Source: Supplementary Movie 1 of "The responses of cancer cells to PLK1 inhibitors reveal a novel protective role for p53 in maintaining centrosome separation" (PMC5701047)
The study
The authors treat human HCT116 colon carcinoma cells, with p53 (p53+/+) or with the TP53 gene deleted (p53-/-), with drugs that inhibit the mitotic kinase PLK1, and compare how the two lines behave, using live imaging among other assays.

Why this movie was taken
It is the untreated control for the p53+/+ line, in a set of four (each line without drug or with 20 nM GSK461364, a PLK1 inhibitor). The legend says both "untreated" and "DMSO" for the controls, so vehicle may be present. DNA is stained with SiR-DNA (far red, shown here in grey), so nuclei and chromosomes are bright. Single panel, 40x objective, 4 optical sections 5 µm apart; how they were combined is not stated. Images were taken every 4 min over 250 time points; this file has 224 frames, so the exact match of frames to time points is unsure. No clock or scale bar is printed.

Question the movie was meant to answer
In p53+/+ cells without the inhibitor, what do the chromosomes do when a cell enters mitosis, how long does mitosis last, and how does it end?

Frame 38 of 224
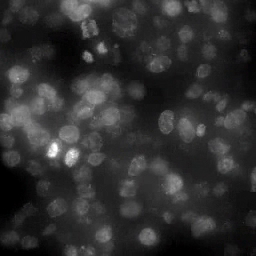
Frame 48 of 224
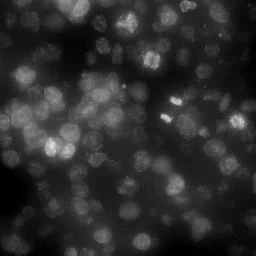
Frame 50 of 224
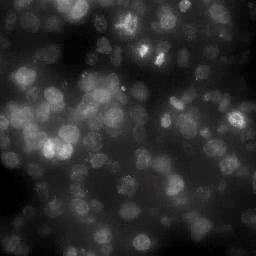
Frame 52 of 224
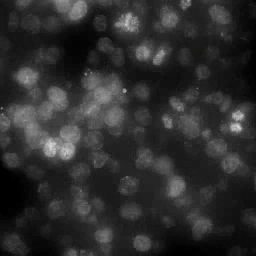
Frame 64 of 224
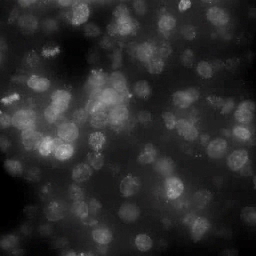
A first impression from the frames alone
Untreated p53+/+ cell with a giant nucleus holds a three-armed plate and separates its DNA into three unequal masses. Seen: a nucleus about twice the area of a large neighbour loses its outline near frame 42, forms a three-armed chromosome figure at 47-54, and opens into three unequal masses at 58-59, about 65-70 min after breakdown against 20-32 min for most cells. Known: multipolar mitoses are often slow and tend to follow genome doubling with extra centrosomes. Inference: a polyploid cell was allowed to cycle despite p53, although p53 is generally expected to restrain such cells. As spontaneous background, it matters when PLK1-inhibitor outcomes are compared. Poles are not labelled.

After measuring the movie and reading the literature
An untreated giant cell splits its DNA three ways
In the drug-free control movie of p53-normal colon cancer cells, 1 of 20 mitoses followed closely, a cell with an unusually large nucleus, took about twice the usual time and appeared to pull its chromosomes into at least three unequal groups, a faulty division already known from genome-doubled cells of this line.

Chromosomes pulled toward two poles lie on a bar; pulled toward three, they lie on a Y and are shared unequally. Of 20 mitoses I followed frame by frame in this drug-free p53+/+ movie, one appears to do the latter.

What could not be tested comes first. Poles are unlabelled, and DNA content is uncalibrated. The one available proxy went against doubling: stain in the mitotic figure is 1.16 times the concurrent median and inside the normal range. An automatic count of separate masses was also weak. It gives three parts in this cell at a single setting, and at some setting in 3 of 18 ordinary divisions.

What is seen is still distinctive. The nucleus is one round body from the first frames, 566-702 px in area against 322-404 px for neighbours. It condenses at frame 42 and forms a clear Y at 47-50. The figure covers 256 px; the largest of 18 ordinary metaphases covers 182. At 58-59 it opens into three masses of roughly 60, 27 and 13% with dim gaps between them. Breakdown to parting takes 16 frames, nominally 64 min, against 6-8 in 18 others. A bent bipolar plate is the main rival, but the deepest gap separates the two masses that it would have to join. From frame 60 the lobes rearrange; a fourth mass is possible and three daughters cannot be followed.

So the observation stands, and multipolar segregation is likely (0.85). Polyploidy is a reasonable inference (0.7), not a measurement. That p53 let the cell cycle is no surprise. In published live imaging, 91% of binucleated HCT116 cells entered mitosis and 29% of mitoses were multipolar (PMC3208627). TP53 wild-type tetraploid HCT116 clones arise on their own (PMC5391719), and multipolar products often fuse (PMC13267767).

No second case was found in three other movies, one scanned only coarsely. The one giant cell followed in the untreated p53-/- movie divided in two after about 13 frames. One cell per line says nothing about p53.

The paper states that all untreated cells examined divided normally; this cell is a likely exception, or was not scored. Slow control cells do appear as an outlier near 96 min in Fig 6B and a late step near 75 min in Fig 5A, and Fig 2 plots about 3-4% of control cells above 4N. None is described as abnormal mitosis.

Verdict: real, ordinary for this line, one more case of a known kind.

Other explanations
1. Bipolar division with a bent or rotated plate, the upper and left masses being one broken, curved set (0.09). For: pooled, the split would be 60/40; ordinary cells rotate to face-on rings; automatic counts mostly return one or two masses. Against: the deepest gap at frame 59 lies between exactly those two masses (0.26), and the Y was present ten frames earlier.
2. Two overlapping cells (0.04). For: sections 5 µm apart, combined in an unstated way. Against: one outline for 40 frames, one synchronous condensation, arms meeting in one figure.
3. Multipolar spindle without genome doubling, by pole fragmentation or loss of cohesion (about 0.2 as the cause). For: stain not doubled. Against: the Y is present within 5 frames of breakdown, before any long delay, and the nucleus was large beforehand.
4. Stain or light stress (contributor, 0.1-0.2). For: dye present throughout; debris and at least two bright condensed, apparently dying cells later. Against: neighbours divide on time and in two. No unstained control to test it.

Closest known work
Nearest: PMC3208627 (opened by passages): live H2B-mCherry HCT116; 91% of binucleated cells enter mitosis, 29% multipolar, with an example series. Same line, p53 status and outcome; doubling was induced by cytochalasin B.
PMC13267767 (opened): 158 lineages of genome-doubled HCT116; tripolar and tetrapolar segregation, products often fusing. Same, including the possible regrouping; doubling induced.
PMC5391719 (opened): TP53 wild-type tetraploid HCT116 clones arise spontaneously and cycle. Same drug-free origin; no multipolar film in the passages read.
PMC13325660 (opened): spontaneous multipolar mitosis, about 1-2% in MCF10A, mostly tripolar, cytokinesis failure. Same kind; other cell type.
PMC11287020 (opened): HCT116 is a line that mostly divides in two after doubling.
PMC10257419, PMC5573351, PMC3248137, PMC8881269 (openings only): related, not read.
Left as new: only that one such cell sits in this paper's untreated control.

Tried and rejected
DNA content from integrated stain: not usable as a ploidy test, as ordinary metaphases vary about threefold, 14-42k.
Automatic count of masses with controls: three parts in this cell at 1 of 15 frame-threshold settings (frames 57-61), and at some setting in 3 of 18 ordinary divisions; not specific, so the three-mass reading rests on the images and the seeded gaps.
Automatic tracking: a check returned nothing, a check merged neighbours; replaced by hand-picked strips.
Watershed nuclear area: unstable, 302-564 px.
Thresholding frame 59 at one fixed level gave one merged mass of 364 px.
Watershed of four masses at frames 60 and 62: not separable.
Possible second multipolar figure at frames 160-166: looks like a bipolar division with an off-plate fragment beside another dividing cell.
Movie 2 crops in a check were misplaced for the giant and the long-condensed cell; redone in a check.

